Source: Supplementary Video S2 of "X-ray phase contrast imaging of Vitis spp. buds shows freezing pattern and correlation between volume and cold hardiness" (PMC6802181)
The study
The authors use synchrotron X-ray phase contrast imaging on dormant and deacclimating buds of three grapevine species (Vitis amurensis, V. riparia, V. vinifera) to study bud structure and cold hardiness, which relies on supercooling of water in the tissues.

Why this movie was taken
A single V. amurensis bud, stored at 4 °C with no days of forcing (day 0), is cooled from above by a stream of cold N2 gas at about 40 °C per hour. Single panel, greyscale, no stain: a 2D projection through the whole bud, with no depth resolution. The black pointed object is the needle thermocouple inside the bud. Clock (min:s) runs 00:00 to 44:57; red and blue labels both give °C, but how they differ is not stated. Exposure 1 s, acquired at 0.56 Hz, 2 µm pixels; no scale bar. Images were aligned to remove slow drift; scratches in a beamline crystal can appear as extra marks.

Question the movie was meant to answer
Does the bud tissue visibly move or change during cooling, and if so when, where and for how long?

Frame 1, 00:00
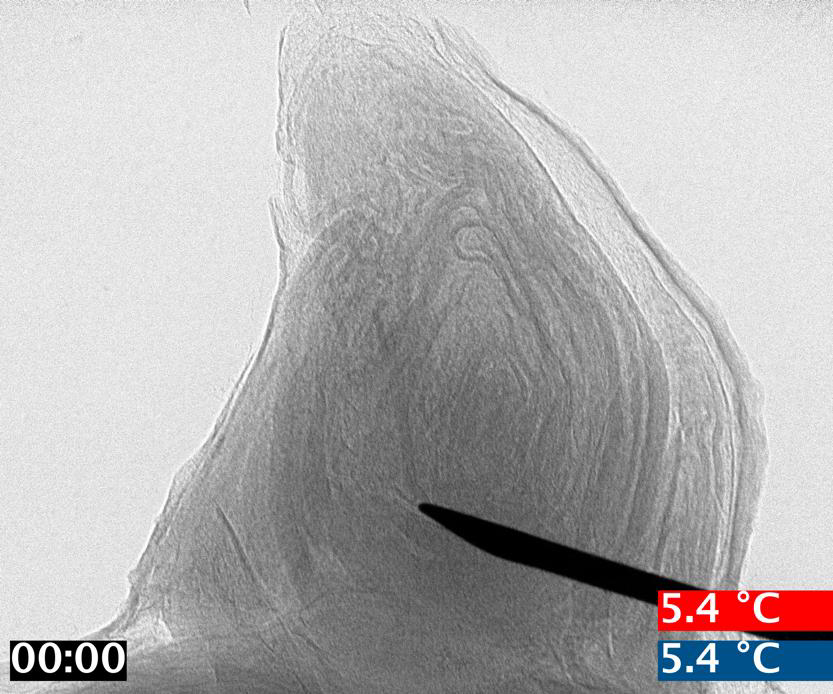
This is a whole dormant bud of *V. amurensis*, a compound shoot in miniature. Tough outer scales enclose a dense core of nested leaf primordia, and probably inflorescence primordia, folded around a short axis that joins the cane at the base. X-rays pick out edges, so tissue borders and air gaps appear as fine lines, and overlapping organs are superimposed.

In dormant grape buds generally, water in the scales and cane freezes at mild subzero temperatures, while the primordia stay liquid by supercooling. Barriers at the bud base and small, solute-rich cells are thought to keep ice out. When supercooling fails, ice forms inside the tissue, releasing heat and killing the cells. Extracellular ice elsewhere may also draw water from the core and shrink it. Cooling this chilled, unforced bud tests whether either process moves the tissue, and where.

For now the bud is above freezing: both readings are 5.4 °C, so ice is not possible. The core's concentric layers are closely packed, and a paler, less dense zone, probably air and woolly hairs, separates them from the outer scale along one flank. The thermocouple pierces that flank and ends within the lower core, so it has already wounded some tissue and could offer a site for ice nucleation.

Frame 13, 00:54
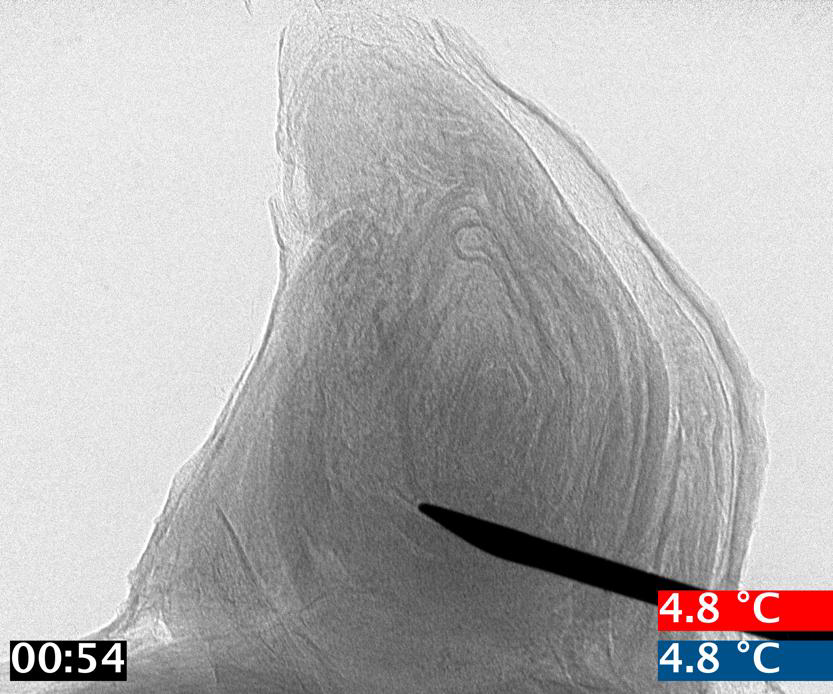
The bud is simply losing heat and has not visibly responded. Both readings fall steadily from 5.4 to 4.8 °C, matching the intended 40 °C per hour, while the scales, the nested primordia and the pale gap along the flank all hold their positions. This is expected: with all tissue water still liquid above 0 °C, there is no ice to push layers apart or pull water from the cells, and thermal contraction over 0.6 °C would be far too small to see.

The stillness makes a useful baseline. The tissue pierced by the thermocouple is not visibly collapsing or pulling away from the needle, so the wound is not deforming the core on this timescale, and neither the dry gas stream nor the X-ray dose has visibly shrunk the bud in this first minute. Slow drying could still emerge later, so a gradual shrinkage would be harder to attribute to freezing than a sudden movement.

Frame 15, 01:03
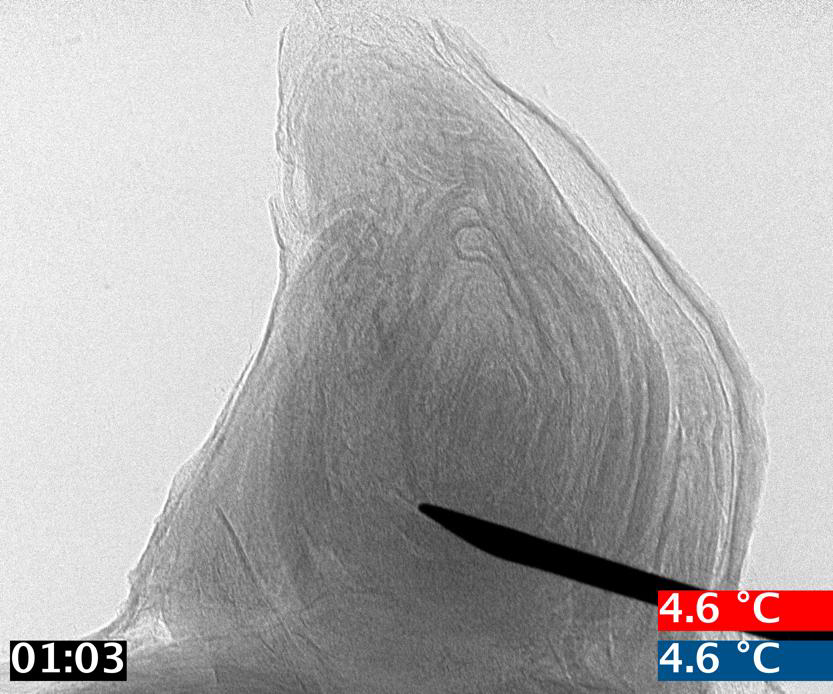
The bud is still only cooling and shows no tissue response. Both readings slip from 4.8 to 4.6 °C, and over the first 63 s the average rate remains close to the intended 40 °C per hour. The nested primordia, the pale gap, the outer scale and the tissue around the thermocouple keep their positions. Slight differences in how sharply some tissue layers show are no larger than image noise, so they are not evidence of shrinkage or sliding.

At this temperature the water cannot freeze, so no ice is present to draw water from the cells. The two readings also still agree, and neither shows a heat pulse. The interval extends the unfrozen baseline, without yet testing the bud's supercooling or its barriers to ice.

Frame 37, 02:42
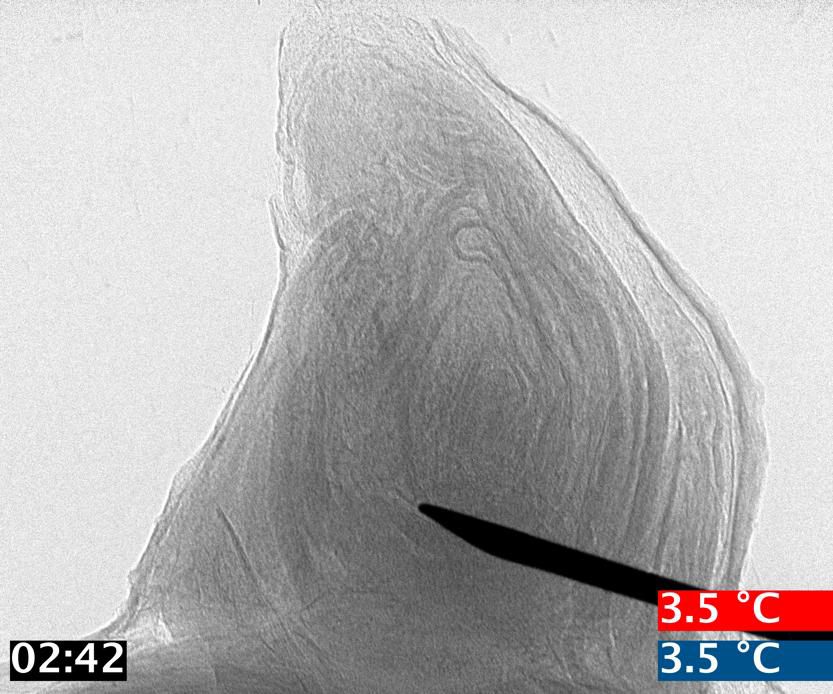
The bud goes on losing heat without a visible structural response. Both readings fall together from 4.6 to 3.5 °C in 99 s, still 40 °C per hour, and no heat pulse interrupts the fall. The nested primordia, the folded tissue near the top of the core, the pale gap and the outer scale all keep their spacing, and the tissue around the thermocouple has neither closed nor opened. The lines and shading near the bud base look slightly different at the end, but faint marks also change in the empty field outside the bud, so this is probably the beam optics and not tissue movement.

After almost three minutes in the dry gas stream, the scale and core have not visibly drawn apart or shrunk. Drying is therefore too slow to detect so far, which strengthens the baseline. The water is still above its melting point, so the bud is not yet supercooling.

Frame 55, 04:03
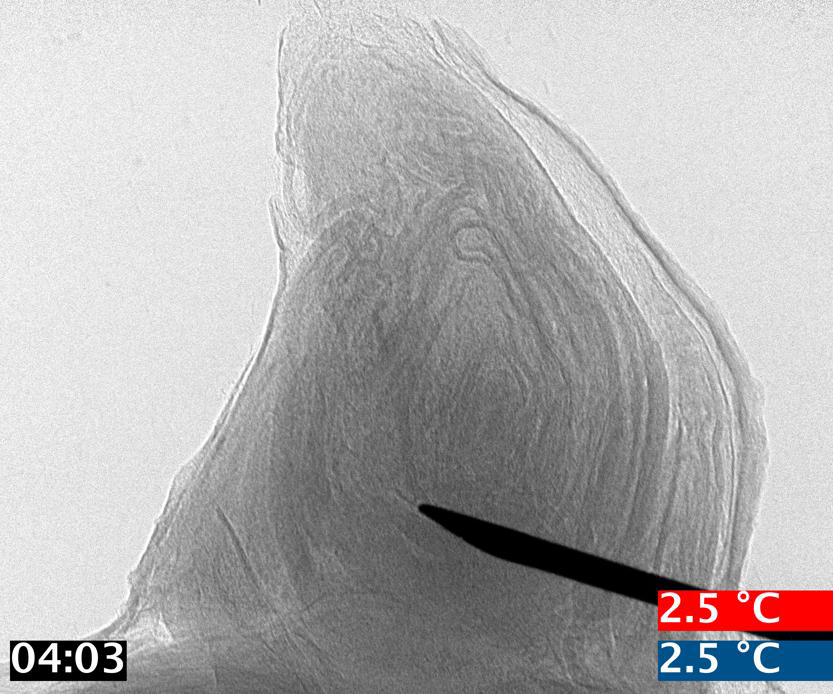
The bud is still cooling passively, with its tissue water liquid and no visible movement. Both readings fall together and steadily from 3.5 to 2.5 °C in 81 s, close to the intended rate and with no heat pulse. The nested primordia, the folded tissue near the top of the core, the pale gap and the outer scale all keep their places, as does the tissue at the thermocouple tip. The small differences in sharpness among the core's layers do not add up to a consistent displacement.

The bud is now clearly below its 4 °C storage temperature, so cooling past the conditions it was held in does not by itself deform the tissue. A few minutes is probably also too short for the cells to acclimate further, so any hardiness tested later should largely be what the bud brought from storage. Supercooling has not begun, because the water is still above its melting point.

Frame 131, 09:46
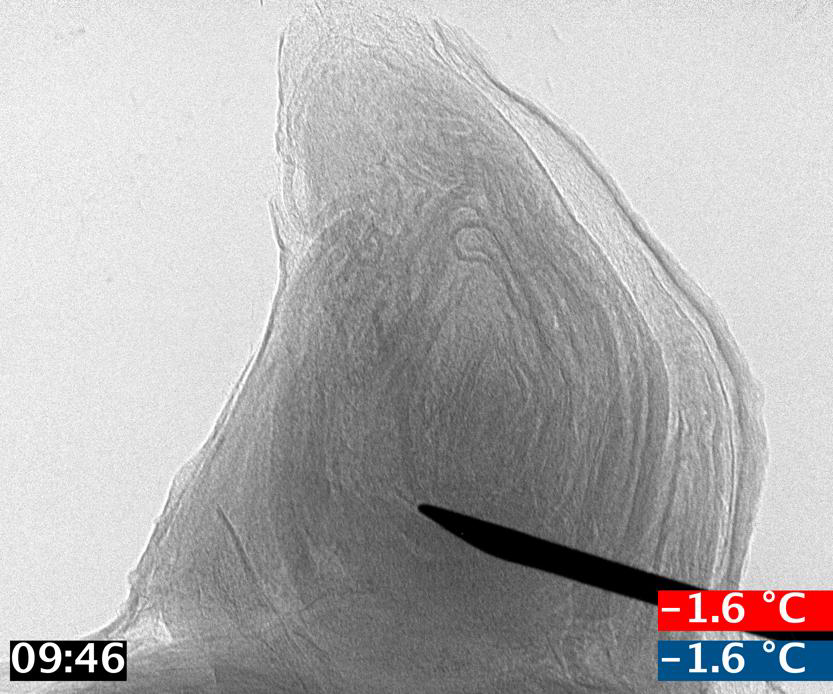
The bud has now crossed 0 °C and appears to be entering a supercooled state without visible ice. Both readings fall together from 2.5 to −1.6 °C at a nearly constant rate of about 43 °C per hour, passing zero between 06:54 and 07:53, with no rebound or plateau that would signal released heat. The nested primordia, pale gap and outer scale hold their places throughout, and so does the tissue at the thermocouple tip.

The dilute water in cell walls and intercellular spaces is probably already below its melting point and only lacks a nucleus. The cells' sap is less certain: in dormant buds, sugars and other solutes commonly lower its melting point by a degree or more, so it may be barely supercooled, if at all. The needle wound has not set off detectable freezing so far, although a little ice in the scales or cane could escape both the image and the readings.

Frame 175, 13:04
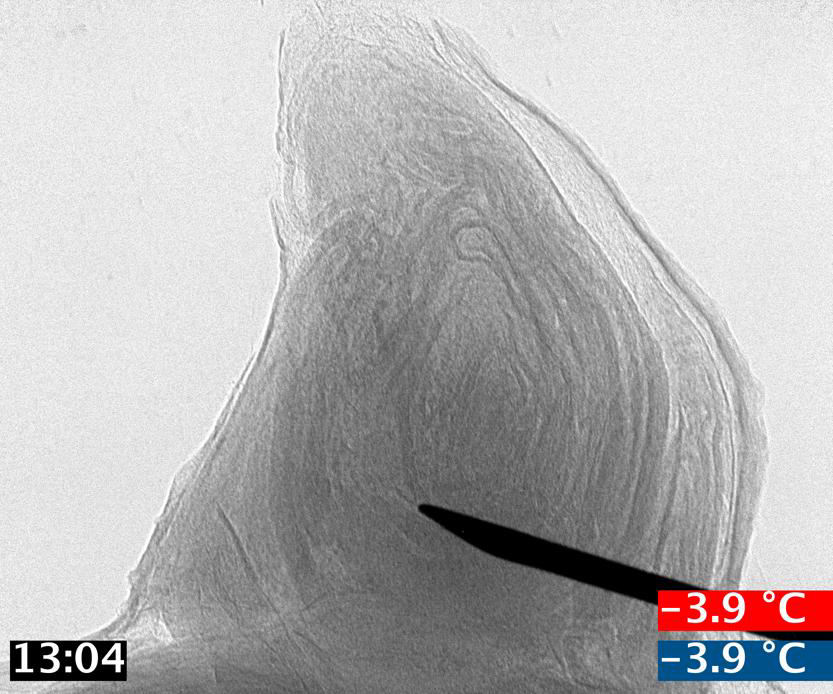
The bud's water has probably moved deeper into supercooling, still with no visible ice or tissue response. Both readings fall together from −1.6 to −3.9 °C at about 42 °C per hour, with no pause or rebound from released heat. The nested primordia, pale gap and outer scale keep their spacing, as does the tissue around the thermocouple tip.

For cell sap to have its melting point at −3.9 °C, it would need about 2 osmoles of solute per kilogram of water. Many of the cells are probably more dilute than that, so they are now likely to be metastable, whereas at −1.6 °C this was doubtful. Ice at this temperature would also pull on cell water with a suction of nearly 5 MPa. The lack of core shrinkage therefore argues against extensive ice in contact with the primordia, though slow water loss through a barrier could still be hidden. The pierced tissue has not yet become a detectable nucleation site.

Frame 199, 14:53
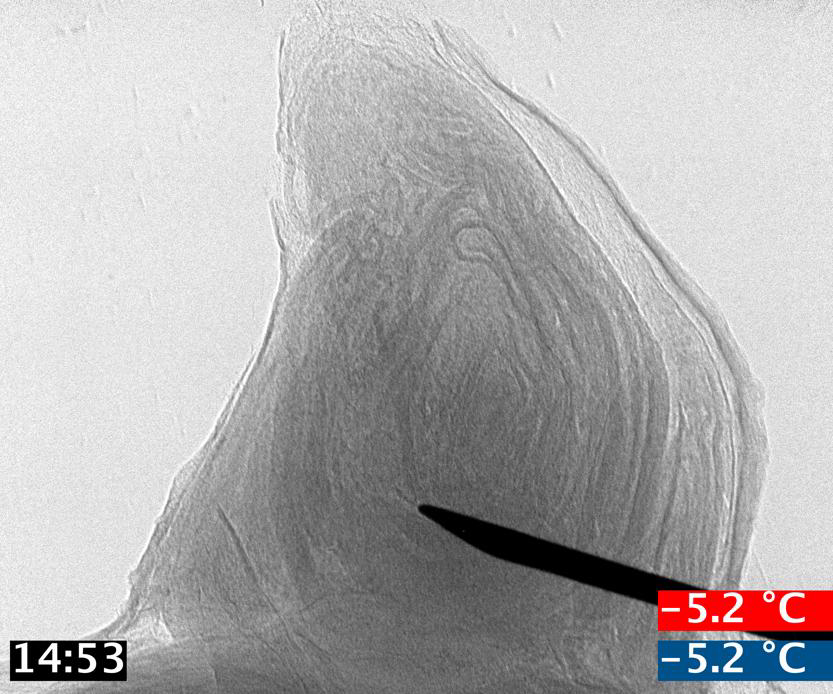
The bud continues to cool with no visible freezing response, so the water in its core is probably still liquid and now more deeply supercooled. Both readings fall together from −3.9 to −5.2 °C in even steps, about 43 °C per hour, without the rebound or slowing that substantial freezing near the needle would cause. The nested primordia neither shrink nor slide past one another, and the pale gap keeps its width and texture, so there is no sign of ice masses growing between core and scale. Small differences in the sharpness of the core's layers come with changes in the marks outside the bud, pointing to the beam optics.

In grape buds generally, water outside the primordia often freezes within several degrees below zero, well before the primordia of a hardy dormant bud do. This bud is therefore reaching a range where that first freezing becomes likely, but its stillness and steady cooling give no evidence that it has begun. A small amount of ice in the scales or cane remains possible.

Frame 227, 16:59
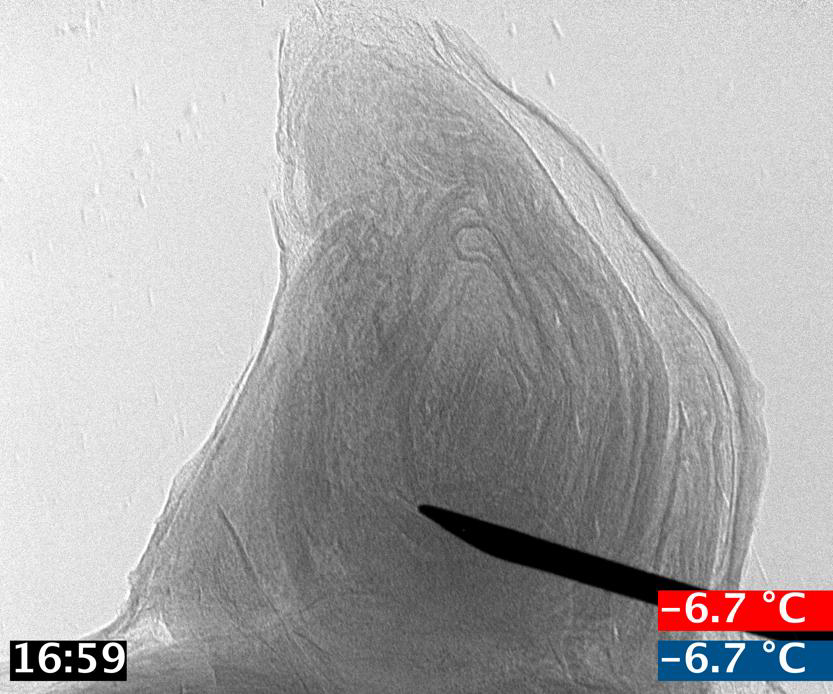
The bud's core probably remains liquid and supercools further, with no visible freezing response. Both readings fall together in even steps from −5.2 to −6.7 °C, about 43 °C per hour, with no heat pulse. The nested primordia keep their spacing, and the pale gap and outer scale neither widen nor draw in. The gradual darkening along this flank also affects the empty field beside the bud, so it reflects the beam and not tissue gaining density or losing water.

Pure water free of nucleators can stay liquid to nearly −40 °C, so persistence here depends less on temperature alone than on the absence of an effective nucleus or of ice spreading in from outside. Because the gas comes from above, the bud tip and exposed scales may be colder than the thermocouple in the lower core. They have probably met a harsher test than −6.7 °C, yet show no movement, although a little static ice there could go undetected.

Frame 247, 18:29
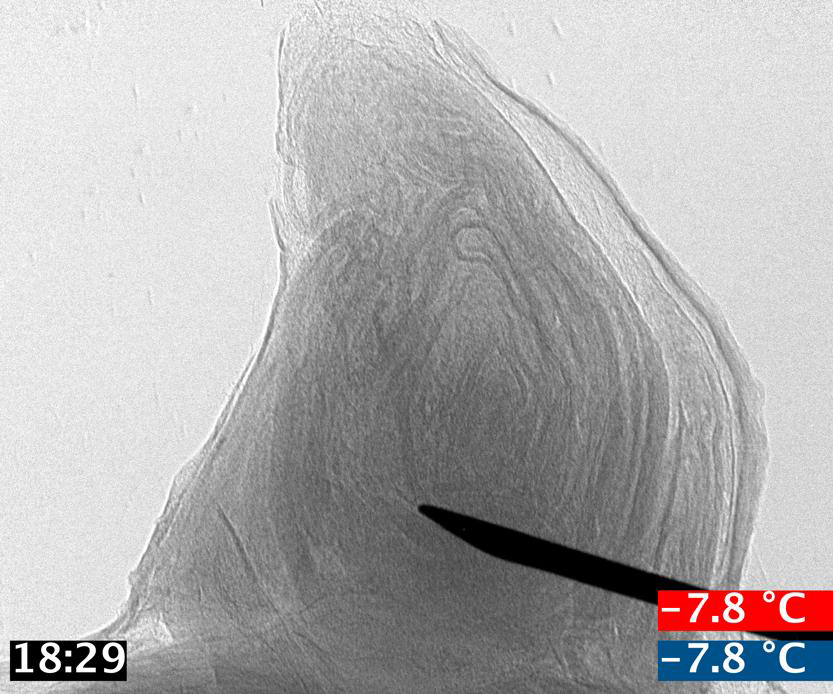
The bud shows no visible freezing response, and its core is probably still liquid and supercooling further. Both readings fall together from −6.7 to −7.8 °C in 90 s, about 44 °C per hour, in even steps with no heat pulse. The nested primordia and the folds above them keep their spacing. The loose scale edge and thin covering on the flank opposite the needle also stay in place, while slight changes in sharpness there are no larger than frame-to-frame noise.

Sap with its melting point at −7.8 °C would need about 4 osmoles of solute per kilogram of water, more than most plant cells hold unless they are strongly dehydrated. Nearly all the core's cells are therefore probably metastable now, depending on the absence of ice nuclei or on barriers to ice. Any ice touching them would pull on their water with about 9 MPa of suction, yet no shrinkage appears. A little ice confined to the scales or cane remains possible.

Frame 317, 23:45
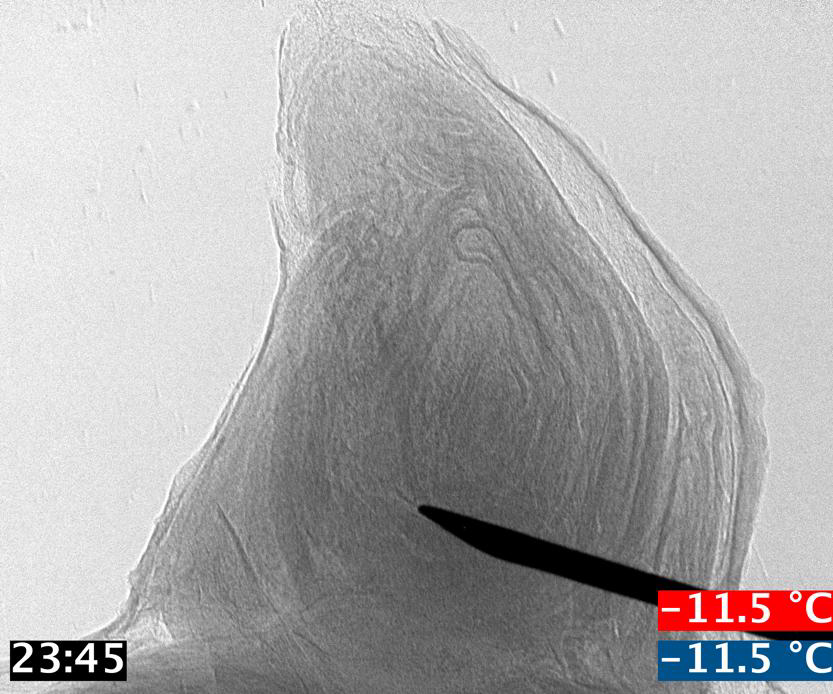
The bud passes −10 °C with no visible freezing response, so its core is probably still liquid and more deeply supercooled. Both readings fall together from −7.8 to −11.5 °C at about 42 °C per hour, in even steps. Dilute water at −11.5 °C needs to freeze only about one seventh of its mass to release enough heat to warm itself to near 0 °C, so abrupt bulk freezing near the needle should have interrupted this fall.

The nested primordia neither shrink nor separate, and the scale and pale gap hold their places; the shading along this flank also changes in the empty field, so it is not drying tissue. In other grape buds, water outside the primordia has often frozen by this range. Here it may be scarce, frozen unnoticed away from the needle, or still supercooled, since nucleation is a chance event and fast cooling gives it less time at each temperature. The frames cannot distinguish these.

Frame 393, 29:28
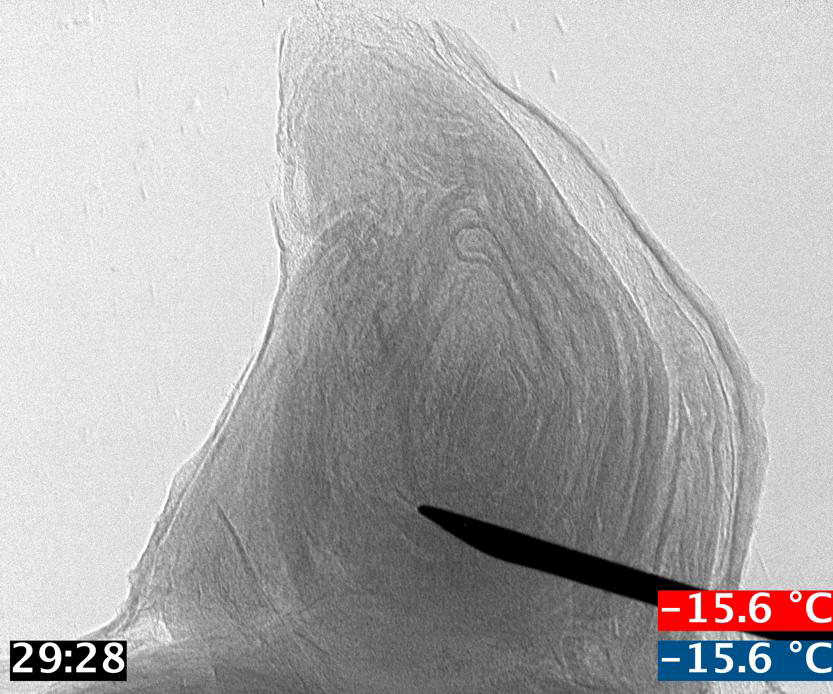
The bud's core probably remains liquid and supercools further, with no visible freezing response down to −15.6 °C. Both readings fall together from −11.5 °C in even steps at about 43 °C per hour, without a heat pulse. The nested primordia, the folds above them, the pale gap and the scale keep their outlines and spacing. Since the start the bud has shortened by only about 0.25% of its height, at a slow pace that began above 0 °C, so slight drying or settling explains this better than ice.

So little change now argues more strongly against the primordia equilibrating with ice elsewhere in the bud. Treated as an ideal solution, sap starting at 2 osmoles per kilogram of water would have to lose about three quarters of its water to match ice at this temperature, which should visibly shrink the core. Either little ice is present outside it, or a barrier and the short time limit water loss. Canes of *V. amurensis* are reported to survive −40 °C or below [PMC9347155], so continued supercooling in its buds is plausible, but the images cannot show survival.

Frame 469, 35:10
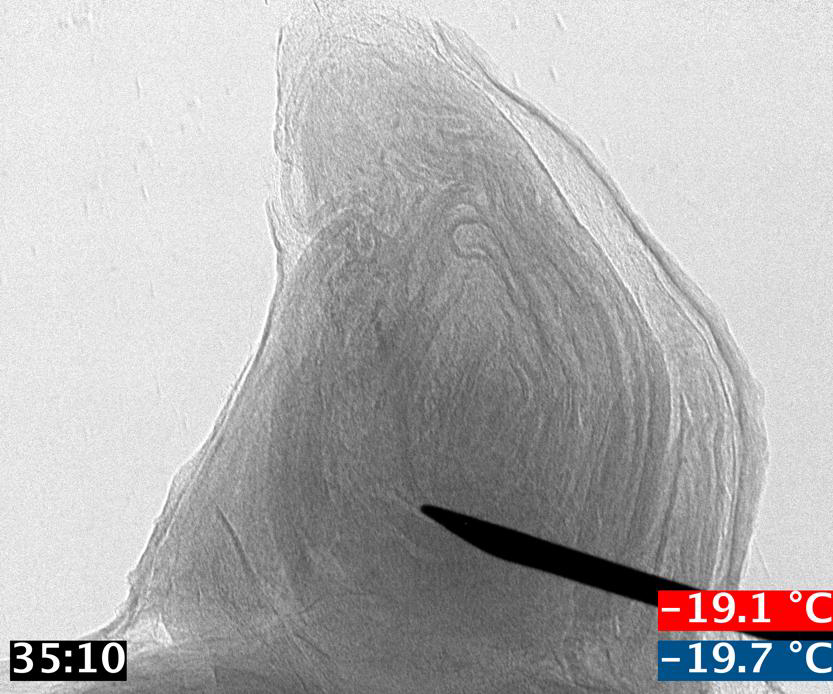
The bud's supercooling fails at 32:10, when water near the thermocouple freezes. Within one frame interval of about 5 s the red reading jumps from −17.5 to −9.4 °C while the blue one continues its steady fall, so red is evidently the measured temperature and blue probably the course expected without freezing. That 8 °C excess would take about a tenth of the local water turning to ice, a minimum because heat was already escaping. It shrinks to 1.7 °C by 33:18 and 0.6 °C at the end.

The tissue starts to move in the same frame. The primordia just above the needle lift and the needle is pushed slightly outward, then the displacement grows toward the periphery. The deep core has nearly finished moving within a minute, the folds above it take about three, and the tip and the scale opposite the needle are still moving at 35:10. By then the core is about 1.7% wider and the bud about 0.7% taller, and the core has pushed into the pale gap. Expansion of water freezing inside the core would fit; water drawn out to ice elsewhere should instead have shrunk it. Freezing therefore probably began among the primordia or at the needle wound. Low-temperature exotherms in grape buds are generally read as lethal freezing inside cells [PMC13662123], so it was probably lethal there.

